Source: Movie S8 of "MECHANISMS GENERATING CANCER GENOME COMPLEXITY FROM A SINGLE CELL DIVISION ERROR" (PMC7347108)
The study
The authors induce chromosome bridges or micronuclei (small separate nuclei holding one or a few chromosomes) in cultured human cells, follow them by live imaging, and use staining and single-cell sequencing to ask what happens to the DNA in these structures.

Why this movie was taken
It belongs to the micronucleus experiments, which parallel those on bridges. One living cell with a micronucleus is followed from interphase towards division. The paper made micronuclei by nocodazole washout; the caption does not repeat this or name the cell line (probably RPE-1, the main line used). Red is H2B-RFP, a histone that labels chromosomes. Green is GFP-RPA2, part of RPA, a protein that binds single-stranded DNA; the authors use it as a live marker of DNA replication. Single merged panel, spinning disk confocal, 100x objective, one frame every 2 min, 46 frames, about 92 min in total. No printed clock or scale bar.

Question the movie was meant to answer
Does the GFP-RPA2 signal on the micronuclear DNA change during the recording, when, and how does it compare with the main chromosomes?

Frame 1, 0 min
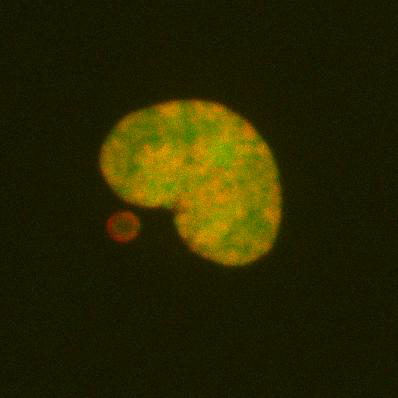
This cell keeps nearly all its chromosomes in one kidney-shaped main nucleus, while one or a few missegregated chromosomes sit beside its indentation in a micronucleus with its own envelope. RPA coats single-stranded DNA exposed during replication or repair. It is made in the cytoplasm and must be imported, so its level in each compartment depends on both import and the DNA available to bind. In other work, micronuclei have fewer nuclear pore proteins and impaired trafficking, often replicate poorly [PMC6051344], and can rupture. The experiment asks whether RPA2 loads onto this DNA as the cell approaches division, when the envelopes break down and mitotic cytoplasm reaches it.

The cell is in interphase: H2B-labelled chromatin is decondensed and both compartments have smooth, sharp borders. RPA2 fills the main nucleus, including spaces poor in H2B, and is almost absent from the cytoplasm. This mostly diffuse pattern, without crisp replication foci, suggests a largely unbound pool, and fits G2, though one frame cannot establish the stage. The micronucleus holds its H2B chromatin as a peripheral shell around a paler centre. Its even RPA2 signal is only about a quarter of the main nuclear level, yet clearly above the cytoplasm. Its envelope is therefore probably closed and importing some RPA2, though poorly; its thinness may also lower the signal. There is no sign yet of extensive RPA-coated DNA.

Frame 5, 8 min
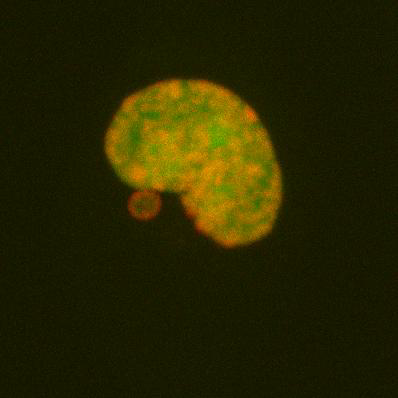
The main nucleus is probably beginning to condense its chromosomes. H2B chromatin gathers gradually into more distinct patches, most clearly at 6 to 8 min, with RPA2 standing out in the spaces between them. This complementary pattern suggests that most RPA2 is still an unbound pool being excluded from compacting chromatin, rather than new loading onto single-stranded DNA. It supports late G2 or very early prophase, although a small shift in focal plane could add to the texture. The envelope still works as a barrier, because RPA2 stays confined to the nucleus. The nuclear border beside the indentation has become uneven, perhaps from chromatin compacting against the envelope or from microtubules pulling on it.

The micronucleus comes to lie against the main nucleus, with no sign of fusion. It keeps its peripheral H2B shell and low internal RPA2, so its DNA shows no detectable RPA2 loading as the main chromosomes start to change.

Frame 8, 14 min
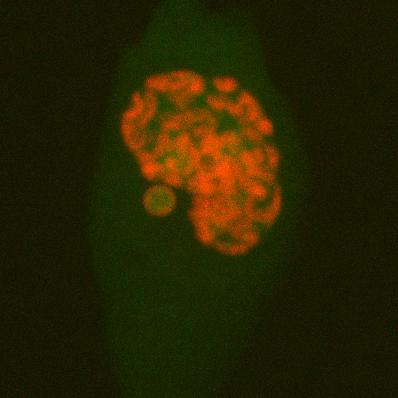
The main nucleus goes through prophase and loses its envelope barrier, releasing its RPA2 into the cytoplasm. Cytoplasmic RPA2 is barely detectable at 10 min, clearer at 12 min and fills the still-elongated cell by 14 min, as nuclear RPA2 falls to less than half its 8 min level. This graded start suggests that nuclear pores leak first, with full breakdown between 12 and 14 min, when the H2B chromatin also resolves into thick, separate chromosomes. Most RPA2 disperses rather than staying on the main chromosomes, which supports the earlier reading of a largely unbound pool.

The micronucleus does the opposite: its diffuse RPA2, always above the cytoplasm, rises by about half between 8 and 14 min. From 12 to 14 min this gain only keeps pace with the cytoplasm around it, so its surplus hardly changes. Continued import through a surviving envelope, now fed by RPA2 from the main nucleus, could explain this; early binding to single-stranded DNA is possible, but no foci mark it. The main barrier has thus failed while the micronucleus still holds its own pool. Its H2B remains a smooth shell without visible chromosome arms, so its condensation appears to lag.

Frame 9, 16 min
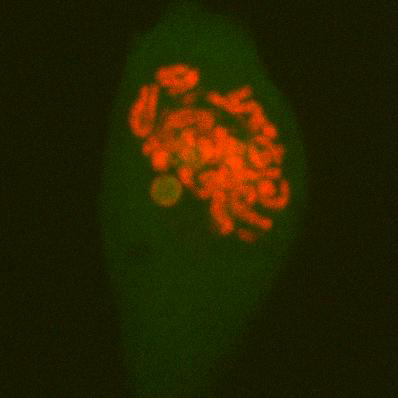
The cell is now in prometaphase. With the envelope gone, the main chromosomes have condensed into separate rods and loops, and some arms extend beyond the former nuclear outline. The set has also become more compact, perhaps through early microtubule capture, though no spindle marker is present. RPA2 is nearly even through the cytoplasm and mostly absent from these chromosomes. A faint patch lingers among them, either a little retained RPA2 or a residual pocket of nuclear material.

The micronucleus has stopped gaining RPA2. Its signal, spread evenly through the interior, is slightly below that at 14 min, while the cytoplasm has gained a little, so its surplus shrinks from about three times to a little over twice the cytoplasmic level. This fits a mostly soluble pool held behind an envelope that is starting to leak, or whose import is slowing, better than progressive loading on single-stranded DNA; a small change of focus could produce so slight a fall. Its H2B shell is less distinct, with chromatin and RPA2 overlapping more across the body. It stays round and smooth without resolved arms, so its DNA lags further behind the main chromosomes in condensing.

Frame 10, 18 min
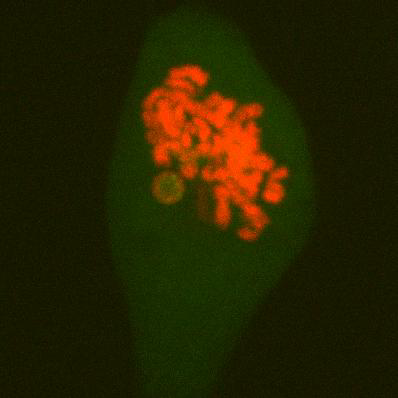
The spindle is probably gathering the main chromosomes in prometaphase. The outlying loops have drawn inward, and the set has tightened into a broader slanting band of shorter, thicker rods, with a few arms still projecting. This fits microtubule capture alongside continued condensation, but the chromosomes are not yet aligned in a plate. They remain mostly free of RPA2; the small patch that lingers among them, on the side facing the micronucleus, is still faintly visible.

The micronucleus loses a little more RPA2 as the cytoplasm gains it. It is still nearly twice the cytoplasmic level, but its surplus is only a little over half of that at 14 min. The two compartments are moving towards balance, as expected if a soluble pool is leaking through a failing envelope; some RPA2 may still be chromatin-bound, but there is as yet no sign of heavy loading. The H2B shell is distinct again around a paler centre, so the blurring at 16 min was probably a change of focal plane rather than lasting chromatin reorganisation. The smooth, round outline, still without arms, shows its chromatin remains uncondensed in form while the main chromosomes advance.

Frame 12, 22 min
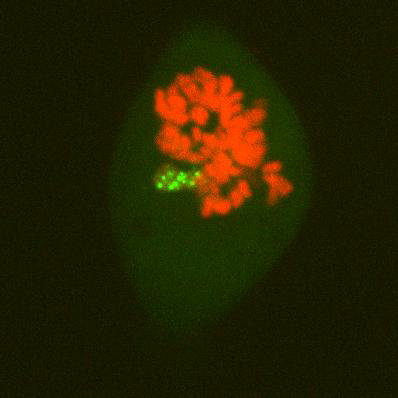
RPA2 is now loading strongly onto the micronuclear DNA. At 20 min the diffuse signal gives way to small foci in short rows while the body is still round; by 22 min many bright foci fill it, far above the cytoplasm. The micronucleus's surplus of RPA2 more than doubles between 18 and 20 min with little change in H2B, so RPA2 is being drawn in from the cytoplasm, not merely regrouped inside. Extensive single-stranded DNA is probably being exposed. A burst of replication in DNA left under-replicated is one likely source; unwinding of stalled forks or resection of breaks could also contribute, and RPA2 alone cannot separate them.

Between 20 and 22 min the micronucleus loses its round outline and stretches toward the main chromosomes until it touches them, perhaps pulled by spindle microtubules. Loading began before this collapse, so the collapse did not start it; the influx suggests that the envelope was already permeable while the body was still round. Entry of mitotic factors from the cytoplasm could therefore be the trigger, though no envelope marker shows this.

The main chromosomes, in a rosette-like prometaphase arrangement, show no RPA2 foci, so the response is specific to the micronucleus. The cell is rounding as its long ends retract.

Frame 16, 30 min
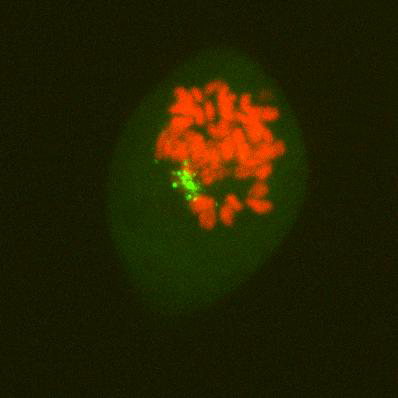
The micronuclear DNA keeps its RPA2 as it joins the edge of the main chromosome set. The stretched body at 22 min shortens and swings round by 28 to 30 min into a compact, irregular cluster lodged between neighbouring chromosomes. Kinetochore capture or sweeping by spindle microtubules could draw it in. Foci now jut out without a common smooth boundary, supporting loss of the envelope. Some merge into larger bright patches, through chromatin crowding or further loading.

RPA2 foci lasting at least 10 min suggest that single-stranded DNA persists or is continually renewed, as expected if replication or repair is not being completed quickly. H2B is weak among them and forms no rods, so this chromatin remains poorly condensed. A tiny separate focus at 30 min could be a detached DNA fragment or a stretched loop.

The main chromosomes reshuffle as short, thick rods but form no metaphase plate, and still carry no clear RPA2 foci.

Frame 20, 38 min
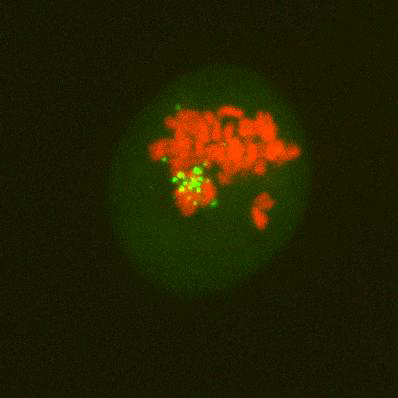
The spindle is now bringing most main chromosomes towards a metaphase plate. The rosette is still loose at 34 min, then flattens by 38 min into a broad, uneven band, while the cell continues to round up. Two short rods stay apart on one side, probably near a spindle pole and awaiting stable biorientation, so the spindle checkpoint is presumably still active.

The micronuclear DNA also stays off the band, on the same side as these rods, possibly because its kinetochore is poorly assembled. Its crowded RPA2 patches open out from 34 min into separate, rounder foci, many overlapping H2B chromatin. Single-stranded DNA therefore persists about 18 min after foci first appeared, but the overlap could come from neighbouring chromosomes lying above or below.

A few small foci sit along the edge of the main set, one on its far side by 36 min. They strengthen the case for detached fragments, although thin DNA threads or RPA2 aggregates remain possible. The main chromosomes otherwise show no widespread loading.

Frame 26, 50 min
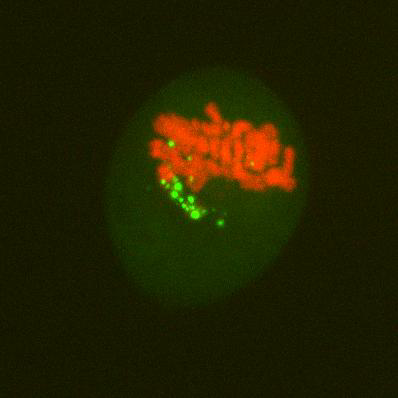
The RPA2-coated micronuclear DNA is being drawn out into a beaded chain, while most main chromosomes tighten further into a metaphase-like band. By 42 min a compact group of foci moves off the H2B-rich chromosomes it overlapped, so much of the 38 min overlap came from neighbouring chromosomes. The RPA2-rich DNA itself carries far less H2B than a condensed chromosome, although a dim H2B signal remains. It is probably loosely packed or stretched. From 44 min the foci string out, and by 50 min they form a curved row from the edge of the band into the cytoplasm, ending in one isolated focus. An extended DNA fibre, tethered at the band and pulled by microtubules, could explain this; a line of fragments remains possible.

The total RPA2 in foci also grows, by about a quarter from 38 to 50 min and by nearly two-thirds since 30 min. Single-stranded DNA is therefore probably still being exposed about 30 min after foci appeared, though more of the chain lying in focus could add to this. A few foci sit on or over main chromosomes, without widespread loading.

The outlying rods dim at 48 min and are gone by 50 min, through congression or leaving focus. Anaphase has not begun, consistent with an active checkpoint.

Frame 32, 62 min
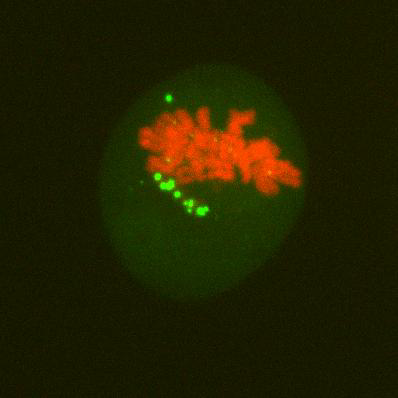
The cell stays in late prometaphase or metaphase. Its main chromosomes shuffle within an uneven band with projecting arms, and their sisters have not separated. This fits an active spindle checkpoint, although no checkpoint or kinetochore marker is present. The unaligned micronuclear chromosome need not be what holds it on: in other RPE-1 cells, misaligned micronuclear chromatids recruited little Mad1 and did not lengthen mitosis [PMC6051344].

The micronuclear DNA remains RPA2-coated about 40 min after foci appeared, and the total in foci is now roughly level, so loading may be nearing its plateau while the single-stranded DNA stays unresolved. Its beaded chain bunches at 54 min, then extends again from the band's edge by 62 min. The isolated outer focus draws back to the chain's end by 60 to 62 min. Moving together shows that the foci are linked, either along one flexible DNA fibre or as fragments tethered to each other, as the CIP2A-TOPBP1 complex does for pulverised micronuclear chromosomes in other cells [PMC10307639]. Fewer, larger foci at 62 min may reflect merging or depth. H2B overlaps the chain at 54 to 56 min, then fades, so a neighbouring chromosome probably passed by.

Another focus moves from the main set to its far edge and by 62 min lies free in the cytoplasm, probably a detached fragment moving poleward.

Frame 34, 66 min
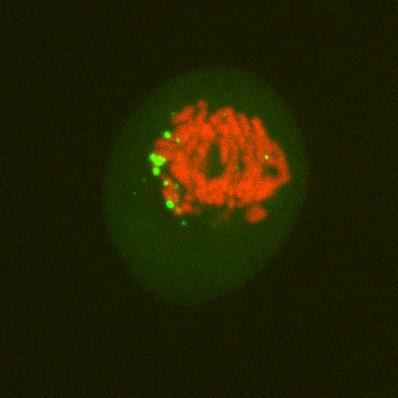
The main chromosomes are probably entering anaphase. The band is still broad and closed at 64 min, but by 66 min many slender H2B strands lie parallel to the cell's long axis and a gap poor in H2B opens between them. The set lengthens along that axis by about a third while its width shrinks by about a tenth, as expected when sister chromatids start to part and are drawn towards opposite poles, with their arms still joining the two sides. Spindle tilt could also open a ring, but would not readily explain the slender parallel strands. Cohesin cleavage has presumably begun, about 52 to 54 min after the main envelope failed.

The micronuclear DNA remains RPA2-coated about 46 min after foci appeared. Its chain divides at 64 min into a cluster at the plate's edge and a few outer foci, with an H2B rod between them; by 66 min the foci line one side of the ring, partly over H2B. The fibre or tethered group may have stretched, broken or been carried along by the parting chromosomes, so fewer visible foci need not mean repair.

The free focus seen at 62 min appears to return to the chromosome edge, so my reading of a detached fragment moving poleward is weakened; a tethered fragment or a thread fits as well.

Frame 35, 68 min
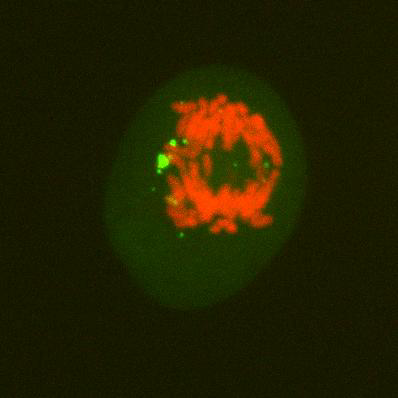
The cell is in early anaphase. The main chromosomes now form two opposing masses along the cell's long axis, with the gap of 66 min widened into a large space almost empty of H2B. The whole set is about half as long again along this axis as it was at 64 min and is about a fifth narrower, as expected when kinetochore fibres pull sister chromatids towards two poles. Trailing arms still join the masses on both sides, which gives the outline of a ring.

The micronuclear DNA remains RPA2-coated about 48 min after foci appeared. Its lobed cluster compacts into one bright patch at the ring's outer edge, beside the joining arms and with little H2B of its own, so it lies near the plane between the two sets rather than travelling with either. The bright focus farther along that edge gives way to a dim signal over H2B, more likely through leaving focus than RPA2 release within 2 min. The main chromosomes still show no widespread loading, only a few faint, isolated foci.

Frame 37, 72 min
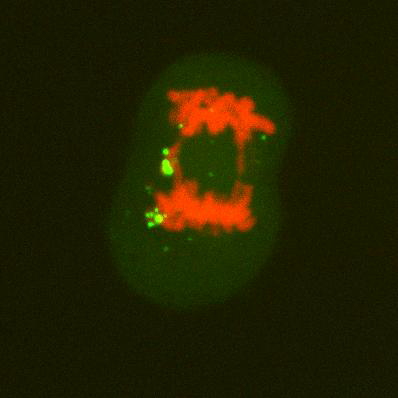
Anaphase advances: at 70 min the sister chromatids form two fully opposed sets, and their centres are about a third farther apart by 72 min than at 68 min. Shallow indentations between them at 72 min show the cleavage furrow starting.

The spindle checkpoint has presumably been satisfied or overridden even though RPA2-coated DNA persists, about 52 min after foci appeared. This fits a checkpoint that senses kinetochore attachment rather than single-stranded DNA. The micronuclear DNA is partitioned unevenly: one bright RPA2 cluster lags in the midzone, while another stays at the edge of one daughter set, partly overlapping its H2B. The lagging part may lack effective kinetochore attachment or remain entangled.

H2B-positive strands on both sides still span much of the gap. They may be chromatin bridges or trailing arms, and carry little RPA2, although the lagging cluster lies against one. The separated main sets show only scattered foci.

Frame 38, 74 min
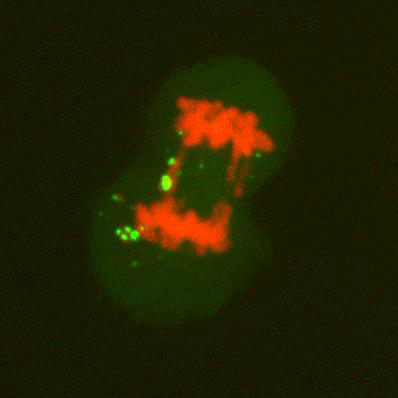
The cell is in late anaphase and is starting cytokinesis: the cleavage furrow cuts in visibly from both sides, while the daughter chromosome sets move only slightly farther apart. The actomyosin ring is presumably closing before the midzone has cleared of chromatin.

On the side away from the RPA2 clusters, the H2B strand now resolves into two parallel strands hanging from one daughter set, with ends short of the other. This favours trailing chromosome arms over a continuous bridge there. The opposite strand still spans most of the gap and could be a true bridge.

The lagging micronuclear DNA stays beside that strand as one compact RPA2-bright body and a smaller focus, close to the furrow plane, so which daughter inherits it is undecided. The other cluster travels with its daughter set but now projects beyond the H2B edge as separate foci, so it is probably only loosely tethered. RPA2 persists about 54 min after foci appeared; single-stranded DNA is thus entering both midzone and daughter unresolved.

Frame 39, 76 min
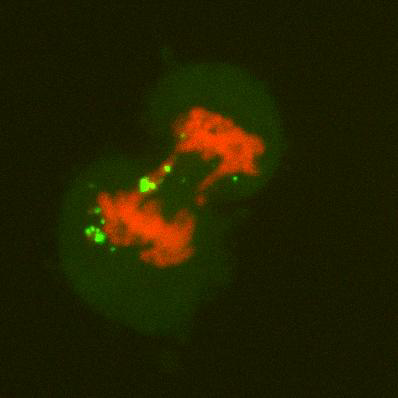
The cell is pushing cytokinesis forward, with the cleavage furrow somewhat deeper and the daughters rounding into two lobes. The chromosome sets move only slightly farther apart and their outlines smooth as arms become less distinct, as expected when late-anaphase chromosomes bunch together before the nuclei reform. They do not visibly shrink, and their H2B begins to dim, so the change is one of clustering rather than further condensation.

The lagging micronuclear DNA is now lobed and nearly touches the daughter set that already has the other RPA2 cluster. It appears to lie on that daughter's side of the furrow, so that cell will probably inherit most of it. Its smaller focus stays nearer the furrow, on the H2B strand, which has thinned toward the opposite set, as a bridge under tension might. On the far side, the two strands now appear as one shorter arm with a separate H2B body beyond its tip, supporting trailing chromatin there, although a thin link could be undetected.

The cluster at the daughter's edge draws closer to its chromosomes. RPA2 remains bright about 56 min after foci appeared, with no sign of resolution.

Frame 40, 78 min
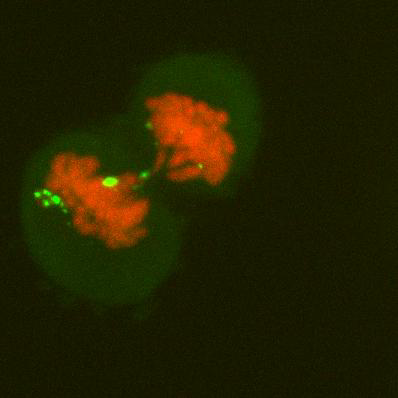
The cell is clearing most of the midzone chromatin into the daughters during late anaphase, although the two chromosome sets hardly move farther apart and the furrow is not clearly deeper. On the far side, the trailing arm has drawn back into its daughter as short parallel rods. This supports arms over a continuous bridge there, with shortening probably coming from chromosome compaction.

Most of the lagging micronuclear DNA now overlaps the inner edge of the daughter already carrying the other RPA2 cluster, as one compact oval body, so that daughter's inheritance of it looks more likely. The smaller RPA2 focus stays near the furrow, now between tapering H2B strands from the two sets. The H2B strand has probably stretched or broken here; an RPA2-coated, histone-poor link is possible, but no continuous thread is visible.

The outer cluster spreads again into a short chain on that daughter's polar side, fitting a flexible fibre. RPA2 persists about 58 min after foci appeared.

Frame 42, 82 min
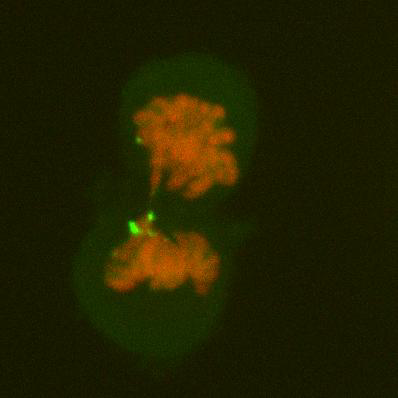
The daughters are moving towards telophase and swing around their connection, with little further chromosome separation. Their new nuclei have probably begun to import RPA2 again. Diffuse RPA2 over both main sets starts to rise by 80 min and is about half as high again at 82 min as at 78 min, while the cytoplasm loses some, so the chromatin regions now hold about twice the cytoplasmic level. This reciprocal shift is hard to explain by focus alone. The signal is diffuse, so it does not suggest single-stranded DNA. H2B dims over the same interval, as expected when chromatin starts to loosen, although focus or bleaching could contribute.

The lagging micronuclear DNA now projects from its daughter's inner edge into the midzone, with its large RPA2 body and smaller focus on a short H2B protrusion. By 82 min the strand from the opposite set tapers to a thin thread almost reaching the smaller focus. This favours a stretched chromatin bridge over the break I considered at 78 min, though continuity is unproven.

The polar RPA2 chain is almost gone by 80 min, more likely turned out of focus than repaired, because the midzone foci stay bright about 62 min after foci appeared.

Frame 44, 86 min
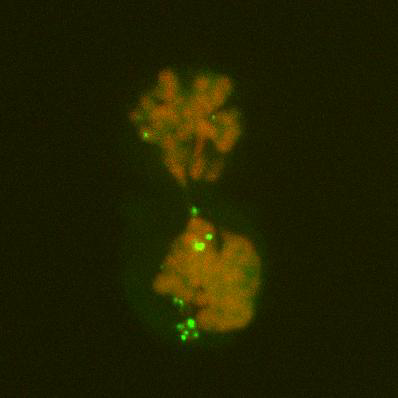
The daughters are rebuilding import-competent nuclei in telophase. Diffuse RPA2 keeps rising over both main chromosome sets from 84 to 86 min as it drains from the cytoplasm, to more than three times the cytoplasmic level. At the same time the daughters pull apart: their chromatin centres are about 30% farther apart than at 82 min and the connection between the cells narrows, as expected from late spindle elongation, furrow closure and the daughters starting to spread. The daughter with most of the micronuclear DNA has merged much of its chromatin into a broad mass, while its sister still shows distinct lobes.

The micronuclear DNA remains RPA2-coated about 66 min after foci appeared. Its polar part is visible again at 86 min as a cluster of foci just outside the main chromatin, so its earlier disappearance was probably loss of focus, not repair. Lying apart, it could be enclosed as a new micronucleus, but no envelope is marked. The large inner body dims at 84 min, then bright foci appear over that daughter's inner H2B lobe, probably the same DNA turned or drawn in. One focus stays in the midzone, facing the sister's tapering strand; a thin bridge remains plausible but unproven.

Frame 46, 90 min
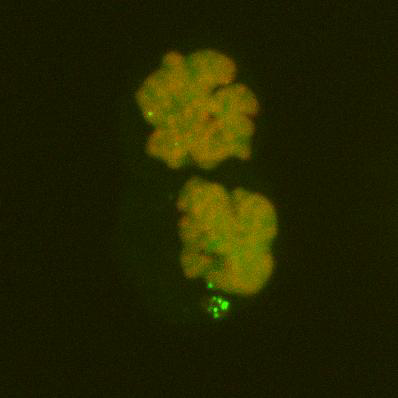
The daughters are completing nuclear reassembly in late telophase. The sister that still showed distinct lobes at 86 min fuses its chromatin into a broad, lobed mass by 88 to 90 min, catching up with the other. Diffuse RPA2 keeps rising over both sets as the cytoplasm dims further, and by 90 min exceeds it about sevenfold, approaching the starting interphase level, so both nuclei are probably importing it through sealed envelopes. As in that nucleus, most of this RPA2 looks unbound. The two nuclei also draw back toward each other, nearly closing the gap between them as they broaden.

The polar micronuclear DNA stays outside its daughter's main nucleus as a tight, rounded group of RPA2 foci with faint H2B, about 70 min after foci first appeared. Its single-stranded DNA has thus passed through mitosis unresolved and may be entering a new micronucleus, though no envelope is marked; in traced RPE-1 divisions about 70% of micronuclear chromatids became micronuclei again [PMC6051344].

The bright foci over that daughter's inner lobe vanish by 88 min, too abruptly to count as repair, and probably left focus. The midzone focus fades and the sister's tapering strand is gone by 90 min, through retraction, breakage or loss of focus, so the fate of any bridge is unknown.

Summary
The cell keeps most chromosomes in a main nucleus and a few in a micronucleus. At 0 min RPA2 fills the nucleus diffusely, probably as an unbound pool. The micronucleus holds about a quarter of that level, still above the nearly empty cytoplasm, so its envelope is probably closed but imports poorly. The main chromosomes condense in prophase from about 8 min. Their envelope fails at 12 to 14 min, releasing RPA2 into the cytoplasm.

Micronuclear RPA2 rises modestly to 14 min, slips back by 18 min, then loads suddenly as bright foci at 20 to 22 min, when the body also loses its round shape. Its DNA joins the edge of the chromosome set and stretches into a beaded chain (44 to 62 min), while RPA2 in foci keeps growing to about 50 min. Anaphase starts at 66 to 68 min; two sets are fully apart by 70 min and a furrow follows at 72 min. Micronuclear DNA splits between the midzone and one daughter's polar side. From about 80 min the daughter nuclei reimport RPA2. At 90 min an RPA2-bright cluster remains outside one nucleus.

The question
Yes. Before mitosis micronuclear RPA2 is low and diffuse. It rises by about half between 8 and 14 min, then falls slightly by 18 min as the cytoplasm gains RPA2, so this early change looks like import and leakage more than binding. Between 18 and 20 min its surplus over the cytoplasm more than doubles without added H2B, and by 22 min intense foci fill it, 6 to 8 min after the main envelope failed. Foci persist to 90 min. The main chromosomes do the opposite: they lose their diffuse RPA2 at 12 to 14 min, carry only scattered small foci, and regain diffuse signal in telophase. The movie answers timing and contrast clearly for this cell. The authors read the onset as sudden DNA replication. The movie supports this only partly: foci indicate single-stranded DNA, but RPA2 cannot distinguish synthesis from unwinding or resection.

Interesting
1. Loading is abrupt and delayed, starting while the micronucleus is still round and after its soluble pool has begun to equalise with the cytoplasm. Late envelope leakage admitting mitotic factors could set the time (moderate confidence in the order, low in the cause). In the authors' bridge movie (Movie S7), RPA2 also appears on the stub within about 5 min of the main nucleus releasing its RPA2. An envelope marker, EdU pulses, and inhibition of CDK1 or replication after mitotic entry would separate these.

2. The RPA2 chain carries much less H2B than condensed chromosomes and bunches and re-extends as a unit. It may be one poorly condensed fibre, or fragments tethered together, as CIP2A-TOPBP1 does for shattered micronuclear chromosomes [PMC10307639] (low for either). DNA FISH for the micronuclear chromosome, with CIP2A and total DNA stains in fast z-stacks, would test continuity.

3. Mitosis takes about 52 to 54 min from envelope loss to anaphase onset, then proceeds with RPA2-coated DNA, which ends partly outside one daughter nucleus. A delay caused by the micronuclear chromosome is uncertain, because misaligned micronuclear chromatids did not lengthen mitosis in other RPE-1 cells [PMC6051344]; its damage may pass into a new micronucleus (low for delay, moderate for inheritance). Comparing sibling cells without micronuclei, imaging MAD2 and lamin B1, and sequencing both daughters would test this.

